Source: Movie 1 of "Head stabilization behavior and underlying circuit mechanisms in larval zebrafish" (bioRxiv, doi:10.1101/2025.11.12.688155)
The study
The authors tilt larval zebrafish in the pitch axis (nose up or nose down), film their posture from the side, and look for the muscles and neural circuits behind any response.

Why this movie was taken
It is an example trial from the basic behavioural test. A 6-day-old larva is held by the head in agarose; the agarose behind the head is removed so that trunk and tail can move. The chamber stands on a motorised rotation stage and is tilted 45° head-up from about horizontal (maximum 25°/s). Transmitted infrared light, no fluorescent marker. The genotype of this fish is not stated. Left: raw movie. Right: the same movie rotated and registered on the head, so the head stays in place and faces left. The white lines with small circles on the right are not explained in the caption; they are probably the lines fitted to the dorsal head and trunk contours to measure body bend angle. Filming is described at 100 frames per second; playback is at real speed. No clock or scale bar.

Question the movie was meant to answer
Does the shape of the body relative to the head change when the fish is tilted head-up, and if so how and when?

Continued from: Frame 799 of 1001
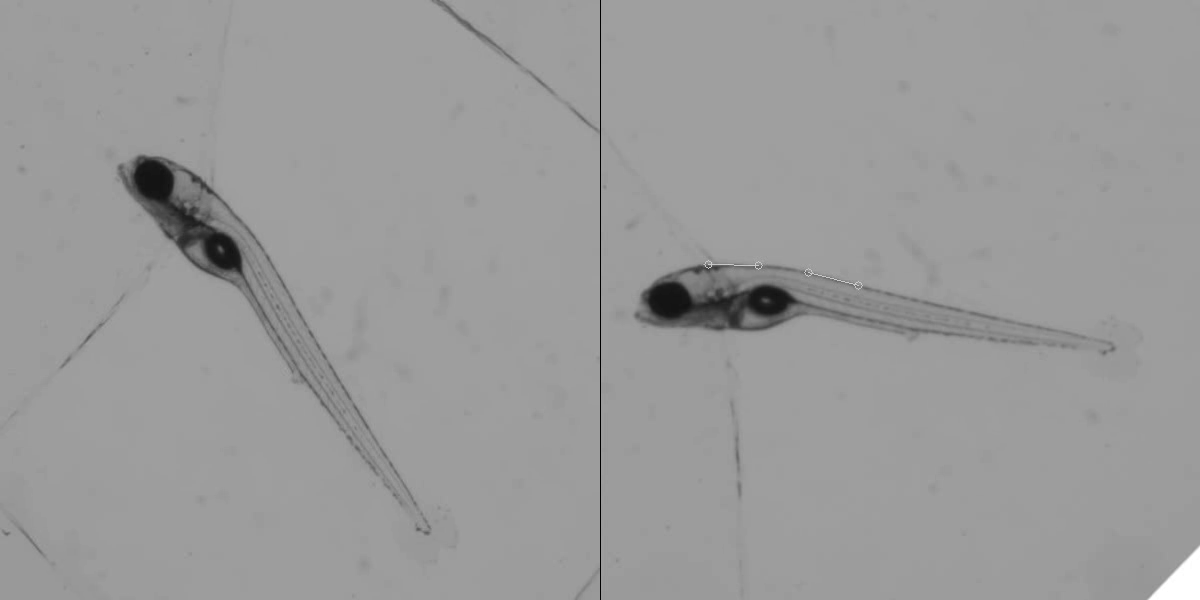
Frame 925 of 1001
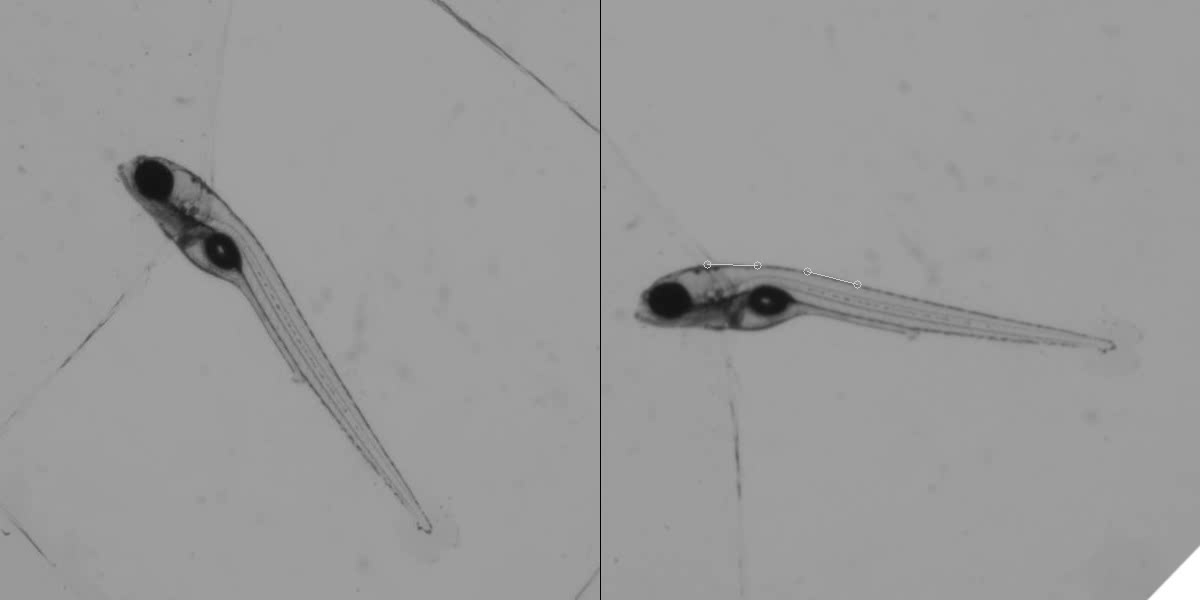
The larva keeps most of its ventral bend from about 8.0 to 9.25 s, more than 3 s after the stage stopped, but the posture has begun to relax. Relative to the still head, the tail tip creeps back dorsally by about 0.3% of body length, and the trunk slope eases by roughly 0.3°, staying near 14°. No tail beats appear, so the posture is held and slowly released without swimming.

The tilt itself is constant, so the loss probably reflects slight adaptation of the vestibular signal, falling muscle force or passive settling; the movie cannot tell these apart. It also says something about the control loop. The fixed head leaves the gravity error uncorrected, so a circuit that kept summing this error would probably bend the body further and further. Instead the anterior bend stays about 7° beyond rest for a 45° tilt and gently declines, as if muscle output were set by the current utricular signal with a little fading. A ceiling on the bend could hide summing, but would not by itself explain the decline.

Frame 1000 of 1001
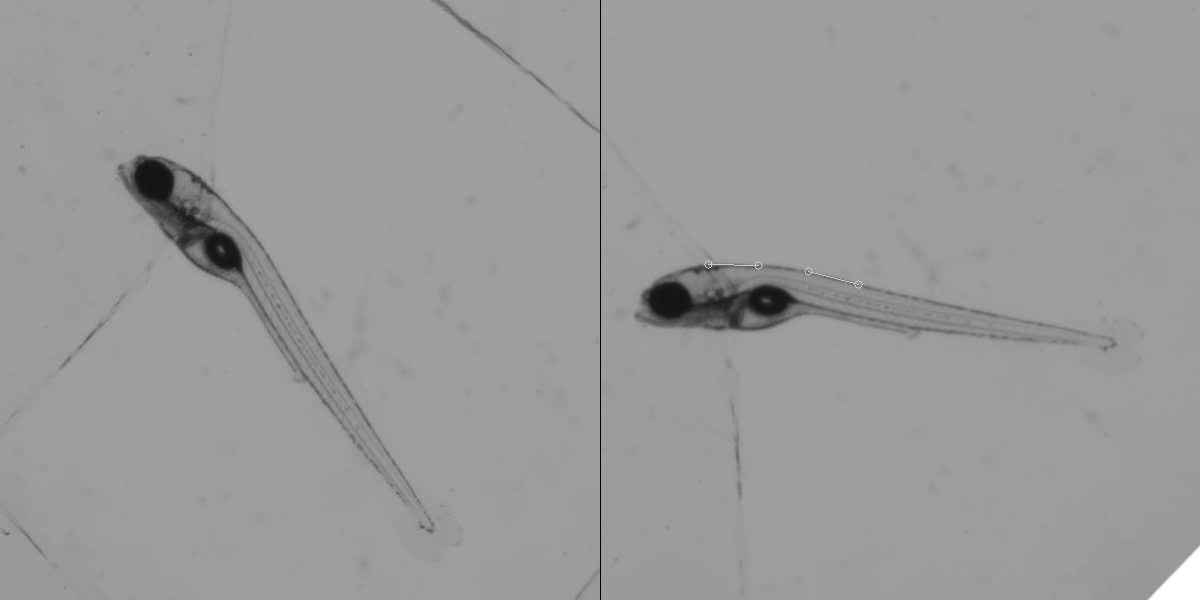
The larva keeps most of its ventral bend to the end of the movie, about 4 s after the stage stopped, while continuing to relax slightly. From about 9.25 to 10 s the tail tip creeps back dorsally by a further 0.3% of body length, about 0.7% in all since the deepest bend, and the trunk slope eases by a few tenths of a degree, with no tail beats. Some 7% of the bend has been lost. The posture therefore far outlasts the rotation but fades a little, as expected if the utricles keep reporting the uncorrected tilt while the drive or the muscle force slowly declines.

Over the whole trial, body shape does change with head-up tilt: the trunk bends ventrally, mostly around and just behind the rear of the swim bladder. The bend becomes detectable about 0.8 s after rotation begins, grows with tilt angle, and settles about 7° beyond rest in the anterior trunk, and 8–9° farther back, soon after the stage stops. In a free fish it would probably help bring the nose down. One trial cannot show the muscles or neurons responsible, or exclude a passive contribution; silencing or paralysis experiments would be needed.

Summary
A larva's utricular otoliths sense pitch through gravity; from other work, vestibular neurons then adjust trunk muscle via brainstem and spinal circuits. This larva, its head fixed, kept a near-horizontal posture until about 3.2 s, with the anterior trunk sloping about 7° from the head line, apart from one tiny ventral shift of the trunk (0.2% of body length at the tail) near 2.7 s. The stage then turned it nose-up. The body kept its shape until about 4.0 s, roughly 9–10° into the tilt. The trunk then bent smoothly toward the belly, without tail beats, as tilt reached about 28° at 4.75 s and 45° by 5.9 s. The anterior trunk slope settled near 14°, and the tail tip moved about 10% of body length. The bend was deepest near 7.4 s, then relaxed by about 7% of its size by the end, 4 s after rotation stopped. Sustained gravity-driven muscle tone is the probable cause, but neither neurons nor muscle activity is visible.

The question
Yes: body shape changes relative to the head. The larva bends its trunk ventrally by about 7° beyond rest, and 8–9° farther back, mostly around and just behind the rear of the swim bladder, while the tail stays nearly straight. Frames 1 and 379 show nearly the same shape before and early in the tilt; frame 475 shows the growing bend, frame 673 the full bend, and frame 1000 its near-complete persistence. The movie answers whether and when clearly for this trial. It answers "how" only partly: it shows the form of the bend, but not which muscles act. The study's companion movies help. A head-down tilt gives the opposite, dorsal bend, whereas the sideways pull of weight and buoyancy weakens for either tilt, so passive forces alone are unlikely to explain both. Light directed at nMLF neurons in a level fish also produces a ventral bend, so that pathway is able to drive one. One trial cannot show how reliable the response is.

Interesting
1. The swim bladder keeps its place relative to the head while the trunk behind it turns ventrally. Bending there could separate lift from weight, as shown for roll (PMC10006170). The location is fairly certain, the function in pitch a guess. Calcium imaging of nearby dorsal and ventral muscle, local muscle ablation, and free-fish tilts would test it.

2. The tail tip creeps back about 0.7% of body length between 7.5 and 10 s, while head and stage stay still. That it happens is fairly certain; the cause could be sensory adaptation, falling muscle force or passive settling. The companion head-down trial relaxes more, by over a quarter of its bend. Holds of minutes, repeated trials and paralysed controls would separate these.

3. The bend appears only after about 0.8 s and 9–10° of tilt, yet later trails the tilt by only about 0.3 s. This could reflect a tilt threshold combined with a short delay, or slow build-up of force. The timing is fairly certain, its cause not. Varying tilt speed would help: a threshold predicts onset at a fixed angle, a delay at a fixed time. Larvae lacking utricular otoliths would test the sensor.

